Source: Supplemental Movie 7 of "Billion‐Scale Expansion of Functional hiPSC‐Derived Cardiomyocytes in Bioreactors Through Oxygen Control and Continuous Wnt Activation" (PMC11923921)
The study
The authors make cardiomyocytes from human induced pluripotent stem cells (hiPSC-CM), expand them with the Wnt activator CHIR99021 in flat static culture or as floating 3D aggregates in stirred bioreactors, let them mature without CHIR99021, and compare their phenotype and function.

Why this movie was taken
It is the optical mapping recording of the flat comparison culture, called 2D_Mat (2D mature culture). These cultures were loaded with the calcium dye rhod-2, lit with green light and filmed with a 128 x 128 pixel EMCCD camera. The movie is a single panel; green on black is a display colour for the calcium signal, presumably brighter when calcium is higher. Individual cells may not be resolved. The protocol used 5 s recordings, at baseline and with electrical pacing, and again after the drug flecainide; which condition this file shows is not stated. No clock or scale bar is visible; the set-up's field of view was 0.5 to 5 mm, and playback speed is not given.

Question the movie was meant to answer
How does the calcium signal behave over time and across the field in a flat culture of these cells?

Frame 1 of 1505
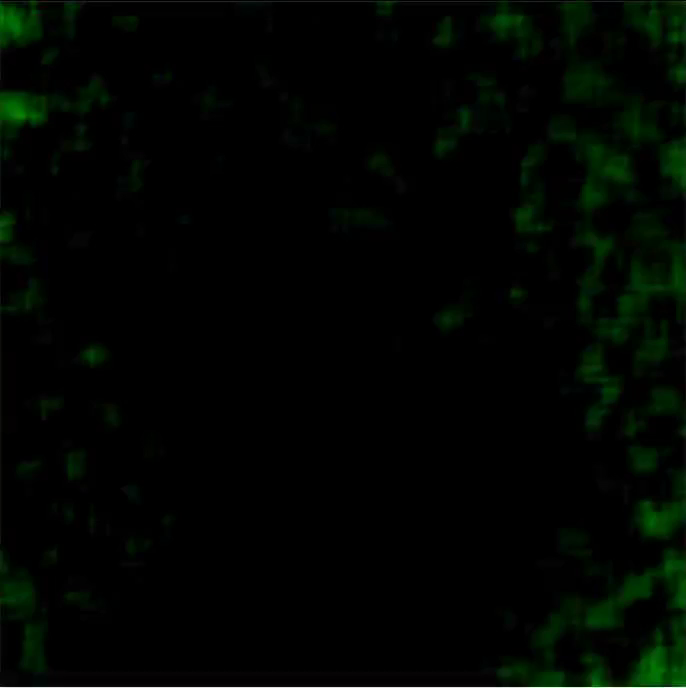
The system is a flat sheet of human stem cell-derived cardiomyocytes, which normally work as one electrically coupled tissue. In such cells, an action potential opens L-type calcium channels, and the entering calcium triggers further release from the sarcoplasmic reticulum through ryanodine receptors. Cytosolic calcium rises within tens of milliseconds and drives contraction, then falls over several hundred milliseconds as SERCA and the sodium-calcium exchanger clear it. Gap junctions pass the excitation on, so a healthy sheet should show a calcium wave sweeping across it with each beat, started by pacemaker-like cells or a pacing electrode. Rhod-2 reports that calcium, and the recording tests how regularly and how uniformly the sheet fires.

Most of the sheet is probably in diastole now, with cytosolic calcium low: the central region gives almost no rhod-2 signal, and only scattered weak patches appear toward the margins, most densely along one side. Those patches could be cells still clearing calcium from an earlier beat, cells beginning to fire, or areas with more dye or cells; noise amplified by display scaling could also produce them. One frame cannot separate these, nor show that the dark centre holds excitable cells. A coordinated rise there would do so.

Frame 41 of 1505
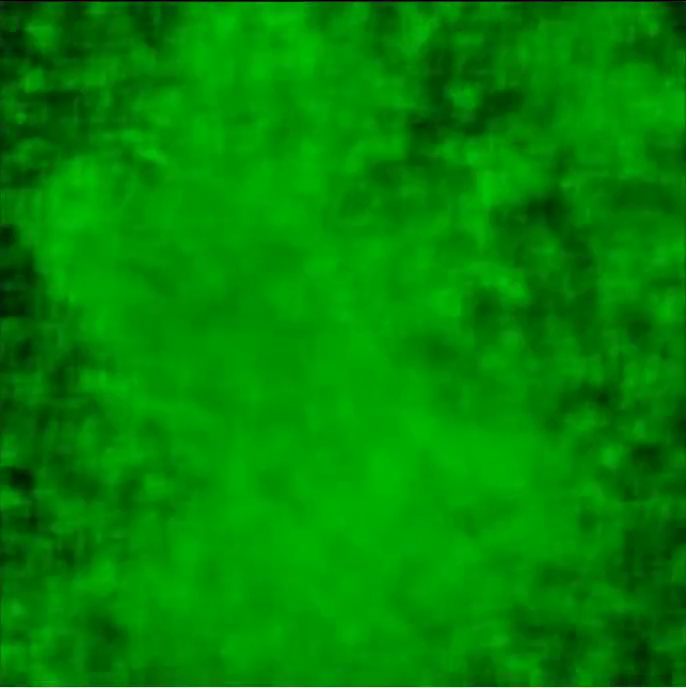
The sheet has fired as a coupled tissue: calcium has risen through nearly all of it in one shared transient, so the dark centre in the first frame was resting, excitable muscle. Rhod-2 signal climbs almost together across the field, steeply at first and then slowing toward a plateau, as expected when L-type entry and ryanodine-receptor release begin to be balanced by SERCA and the exchanger.

Part of one side lags early, staying dark while the centre and opposite side are already rising, then catches up. This hints at activation spreading toward that side, but no sharp wavefront shows, probably because conduction crosses the field quickly compared with the calcium rise. If the file spans one 5 s recording, the rise took roughly 0.13 s.

Several early marginal patches on the lagging side faded before the main rise, so they probably were not initiation sites. The margins remain mottled and changeable, more likely from weak, noisy signal there than from independently firing cells.

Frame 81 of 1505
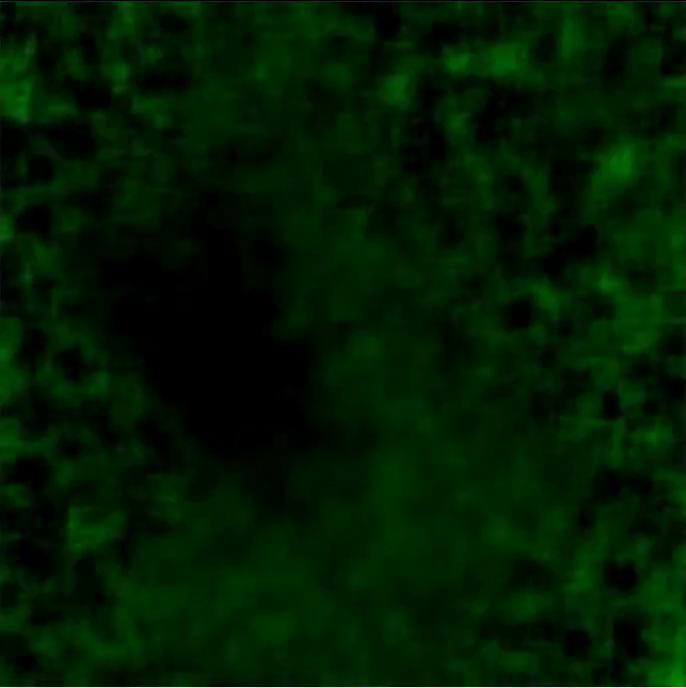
The sheet is now relaxing from its beat: after calcium peaks shortly past the previous frame, cells across the field clear it together, and rhod-2 in the central muscle falls to about a fifth of its peak. SERCA is probably returning most of it to the sarcoplasmic reticulum while the sodium-calcium exchanger expels the rest, as repolarisation closes the L-type channels.

Recovery is not uniform. A patch beside the centre dims first and its dark area widens, while a neighbouring band stays high longest before also fading. The patch may have fired earlier, or its cells may have shorter action potentials or faster calcium removal. It also peaked about a tenth lower than its neighbours, so an offset in its baseline could make it look cleared too soon; tissue motion could exaggerate the difference as well.

If the file spans 5 s, this part of the fall took about 0.1 s, with a tail still to come. The margins stay mottled, but taken as whole areas they fall with the beat and pass half their peak slightly before the centre does, so some of their signal probably comes from muscle in the same beat.

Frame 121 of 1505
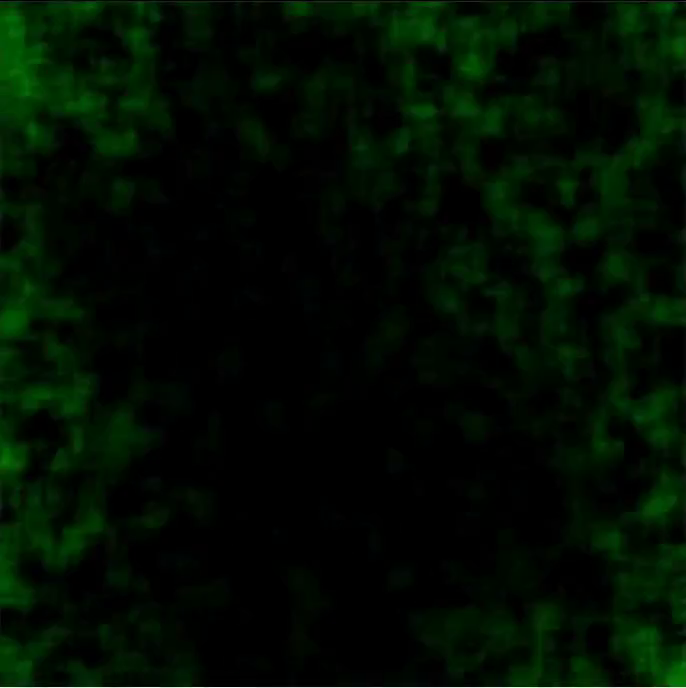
The sheet has finished clearing its calcium and returned to diastole. The band that held calcium longest fades steadily and joins the dark central region about halfway through this interval, and the centre then stays near its floor. Late-relaxing cells therefore lagged rather than kept calcium high, although display clipping could hide small differences in resting level. SERCA and the exchanger have probably brought cytosolic calcium low enough for the myofilaments to relax, while the L-type channels and ryanodine receptors recover for the next beat.

Including this tail, the whole fall takes about 0.17 s if the file spans 5 s. Decay is probably somewhat slower than the rise, as expected, though only slightly.

No coordinated rise follows yet. The faint central flecks and shifting marginal patches do not spread or persist as a wave would, so they are more likely noise than spontaneous calcium release or a new beat.

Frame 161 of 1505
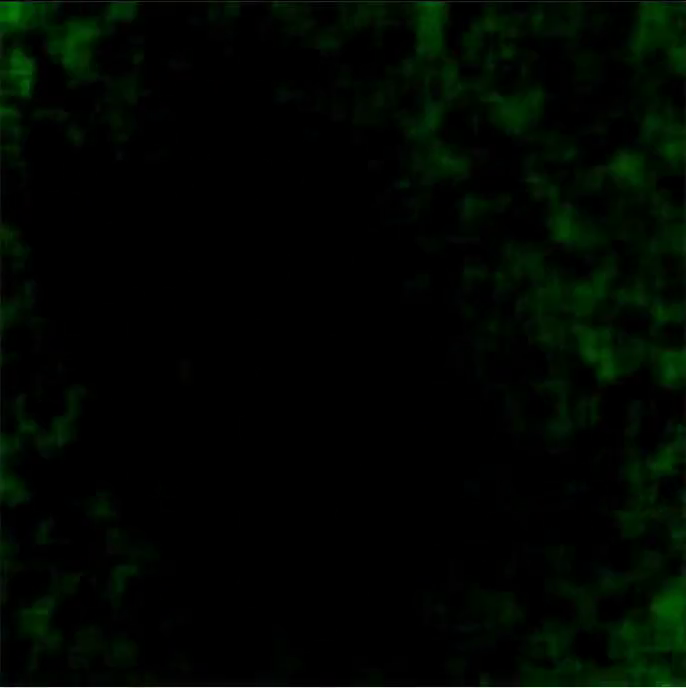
The sheet stays in diastole: no calcium transient has visibly started, and the central muscle holds its low resting signal. Since the last slow cells relaxed, this quiet period has lasted roughly 0.2 s if the file spans 5 s. Ryanodine receptors are probably recovering from release while SERCA keeps the sarcoplasmic reticulum loaded. Any slow pacemaker depolarisation toward the next beat would be largely invisible to rhod-2, so the cells could be drifting toward threshold or waiting for a pacing pulse.

The margins end the interval dimmer than at any earlier point in this pause, at about a third of their average resting signal, so this is more than their usual flicker. It could be a last step of calcium removal, but a sudden late drop after a flat pause fits signal filtering or baseline correction better. Their patches change position without spreading into the centre, which favours noise over local calcium waves. At this resolution, no after-beat or sustained spontaneous release is detectable, although small sparks within single cells would be missed.

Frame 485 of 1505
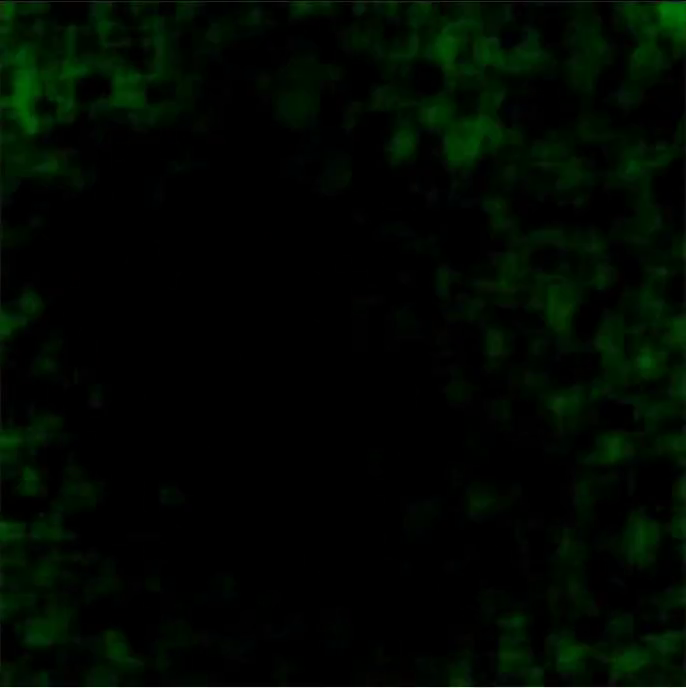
The sheet is at rest again after two more shared beats. Its central muscle returns to the same low rhod-2 level as before, so SERCA and the exchanger are keeping pace, with no visible diastolic calcium build-up.

In both beats, calcium appears first in an elongated patch beside the centre and spreads outward, reaching nearly all the central muscle within about 10 frames; the side that lagged before is late again. The patch also dims first, while muscle beyond it stays high longest. Yet calcium stays above half its peak for about 53 frames in the patch and much the same in the centre, so early recovery follows mainly from early firing, not from a shorter transient. Activation probably spreads from there, either from a local pacemaker focus or as a wave surfacing from elsewhere.

The cycle of about 162 frames would be 1.85 Hz if the file spans 5 s. Unpaced hiPSC-CM clusters averaged 1.26 Hz, range 0.78 to 1.92 Hz, in one study [PMC6773847], so this is brisk but possible without pacing. The margins rise and fall with both beats, although patches flicker there between them, so at least some marginal muscle probably fires with the sheet.

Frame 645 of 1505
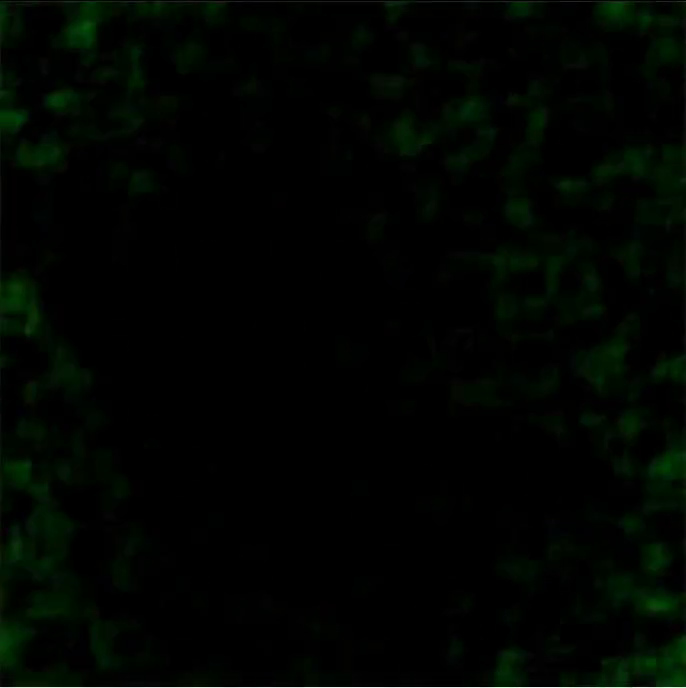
The sheet completes another shared beat and returns to rest, with central rhod-2 signal again at its floor. SERCA and the exchanger therefore still clear each calcium load before the next beat, with no visible diastolic build-up, though clipping could hide a small one.

The order repeats: calcium leads in the elongated strip beside the centre, then rises across the central muscle, and the strip's side dims before the muscle beyond it. A repeated route favours a stable pacemaker focus or stimulus entry over wandering re-entry. Rest returning at about 162-frame spacing fits a regular rhythm, which either a steady pacemaker or pacing would give.

The margins brighten with this beat too, peaking somewhat before the centre, which strengthens the case that marginal cells fire with the sheet. They stay patchily brighter once the centre is dark, but this residue is flat rather than falling, so late recovery explains it less well than noise stretched by the display.

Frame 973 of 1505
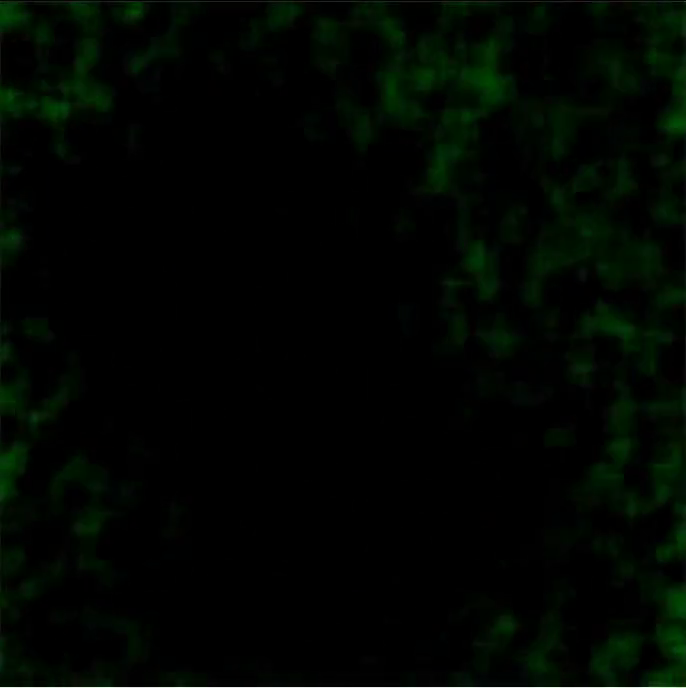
The sheet keeps firing as one coupled tissue with the same rhythm and activation order, and is again in diastole after two more beats. In each, calcium appears first in the elongated strip beside the centre. It then rises through nearly the whole field and falls first on the strip's side, while muscle beyond the centre stays high longer. The rise takes about 45 frames and the fall about 55, near 0.15 s and 0.18 s if the file spans 5 s, so L-type entry, ryanodine-receptor release and SERCA clearance appear stable.

The strip's upstrokes keep a spacing of about 162 frames to within roughly a frame. That is tighter than the 3% variation reported for unpaced hiPSC-CM clusters [PMC6773847], although only a few beats are compared here, so a pacing stimulus becomes the likelier driver. Progressive conduction slowing or a wandering focus is unlikely, although a steady flecainide effect cannot be excluded without a baseline.

The margins drop to their dimmest just before the next upstroke would be due, as they did before earlier beats. A dip locked to the rhythm is not flicker or calcium after-release; filtering around the sharp upstroke is a likely cause.

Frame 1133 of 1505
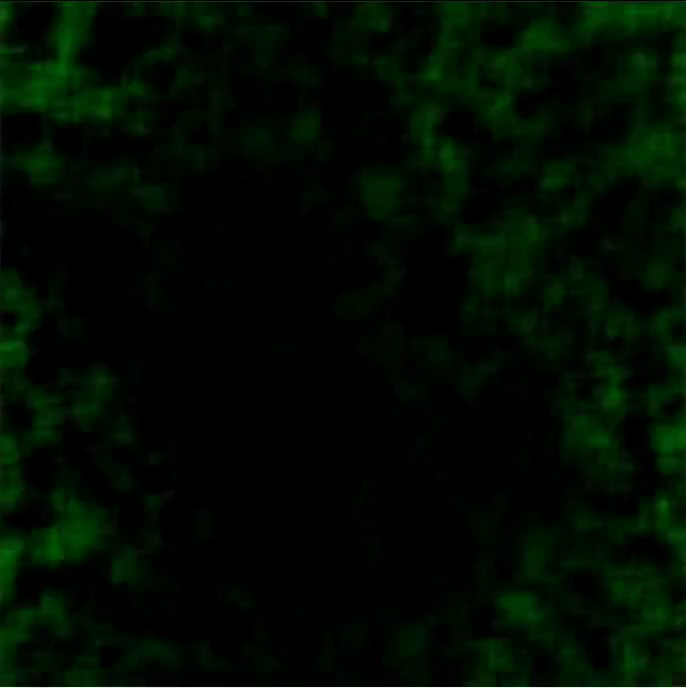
The sheet fires another coupled beat and returns to diastole, so its excitation-contraction cycle is holding steady. Calcium is already high throughout the field about 27 frames after rest, under 0.1 s if the file spans 5 s, and highest in the strip beside the centre. The peak then shifts to muscle beyond the strip as cells on the strip's near side dim, and that far muscle clears last. The same route beat after beat favours one stable pacemaker focus or stimulus entry. Central signal is near its floor by about two-thirds of the cycle, probably leaving time for L-type channels and ryanodine receptors to recover before the next beat.

Marginal cells on the strip's side brighten with the beat and begin to dim while the centre is still high, then settle to a patchy level with no clear second rise. This favours noise over late recovery or calcium after-release there. The slightly brighter flecks now do not involve the strip, so they are probably not the next beat.

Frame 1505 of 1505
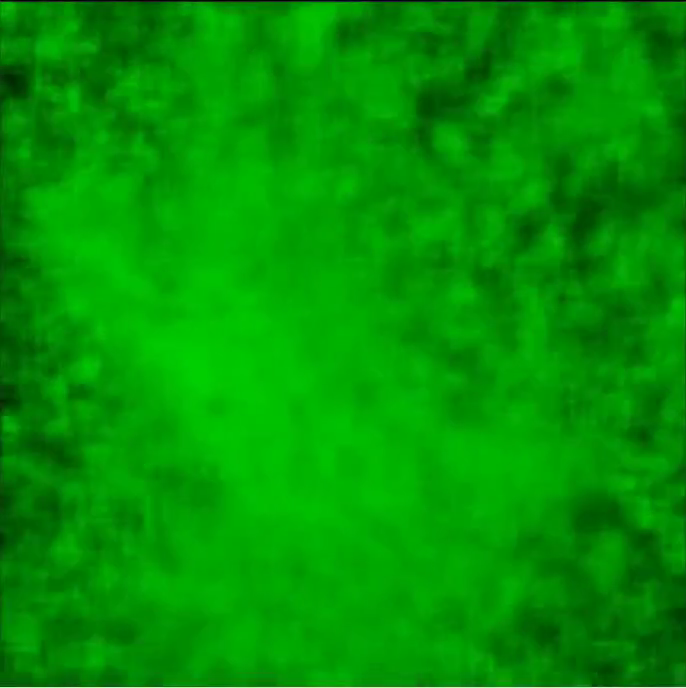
The sheet fires for the third time in this interval as the recording ends, with calcium high nearly everywhere and strongest in the strip beside the centre. This beat shows how activation spreads: calcium appears in the strip alone, covers about half the central muscle three frames later and nearly all of it within 10 frames of first appearing, about 0.03 s if the file spans 5 s. Spread is faster along the strip than across it. Gap junctions probably carry excitation outward, with each cell adding its own L-type entry and ryanodine-receptor release. Margins on both sides rise too, strengthening the case that they contain coupled, firing muscle.

In the two beats before, calcium cleared first on the strip's side and later beyond it, each followed by about 65 quiet frames.

This is the tenth beat. Spacing from the second to the tenth is 162.4 frames, or 1.85 Hz if the file spans 5 s, varying by only about 0.3%, so pacing is likely though the stimulus itself is not visible. Rhythm and route are stable, while the drug condition remains unknown. The movie ends before this beat's recovery.

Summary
Each beat of this heart muscle sheet is one coupled calcium cycle. In such cells, L-type calcium entry triggers ryanodine-receptor release, gap junctions spread the excitation, and SERCA and the sodium-calcium exchanger clear the calcium. The rhod-2 signal shows only the calcium; these molecular steps are inferred.

The first transient begins as the movie starts, peaks around frames 43 to 49 and is over by about frame 100 in the central muscle. Eight more full transients follow, and a tenth starts near frame 1461 and is still high when the movie ends. Upstrokes are 162.4 frames apart, near 0.54 s or 1.85 Hz if the file spans 5 s. Central transients last roughly 95 frames (0.32 s): about 45 rising and 50 to 55 falling, followed by about 65 quiet frames. From the second beat on, a strip beside the centre leads every time, and muscle beyond it clears later.

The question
Calcium rises and falls in regular, nearly field-wide transients, with a low signal between them. There are no missed, extra or alternating beats. From the second beat on, spacing varies by about 0.3%, against about 3% in unpaced hiPSC-CM clusters [PMC6773847]. Over so few beats this favours pacing without proving it.

Across the field, activation starts at almost the same place each time and spreads outward. Beyond the strip, muscle reaches half its peak 8 to 9 frames after it, about 0.03 s if the file spans 5 s. That delay and the order are clear, but with the field anywhere from 0.5 to 5 mm and the frame rate unstated, they give no usable conduction velocity. Each area also seems to be displayed on its own scale, so brightness does not compare calcium levels between areas, and clipping could hide a small resting change. The movie cannot show a flecainide effect.

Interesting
1. The strip fires and recovers first. In beats two to nine its calcium stays above half-peak for about 54 frames, no shorter than in the centre (53) or beyond it (50 to 51). Early recovery therefore follows from early firing, with no sign of a shorter transient. The strip may lie near a pacemaker focus, a stimulus entry or a point where a deeper wave surfaces. Voltage-dye maps with the pacing site moved would separate these.

2. The first transient looks dimmer and shorter only in the strip; muscle beyond it matches later beats. The strip's trace is simply lower by a near-constant amount until it reaches the floor. A baseline set when the strip had already begun to rise explains this better than a smaller sarcoplasmic reticulum load. It also exaggerates the early dark patch at frame 81. Raw traces with earlier beats would decide.

3. Marginal patches brighten with every beat, then shift and flicker during rest. The beat signal is probably real muscle: in Supplemental Movie 8 the apparently cell-free surroundings flicker to similar brightness without following the aggregate. The resting patches are probably amplified noise, since little of their fine pattern survives even three frames. The margins also dip just before each upstroke, likely from filtering. Raw intensity maps and a contraction blocker would test both.

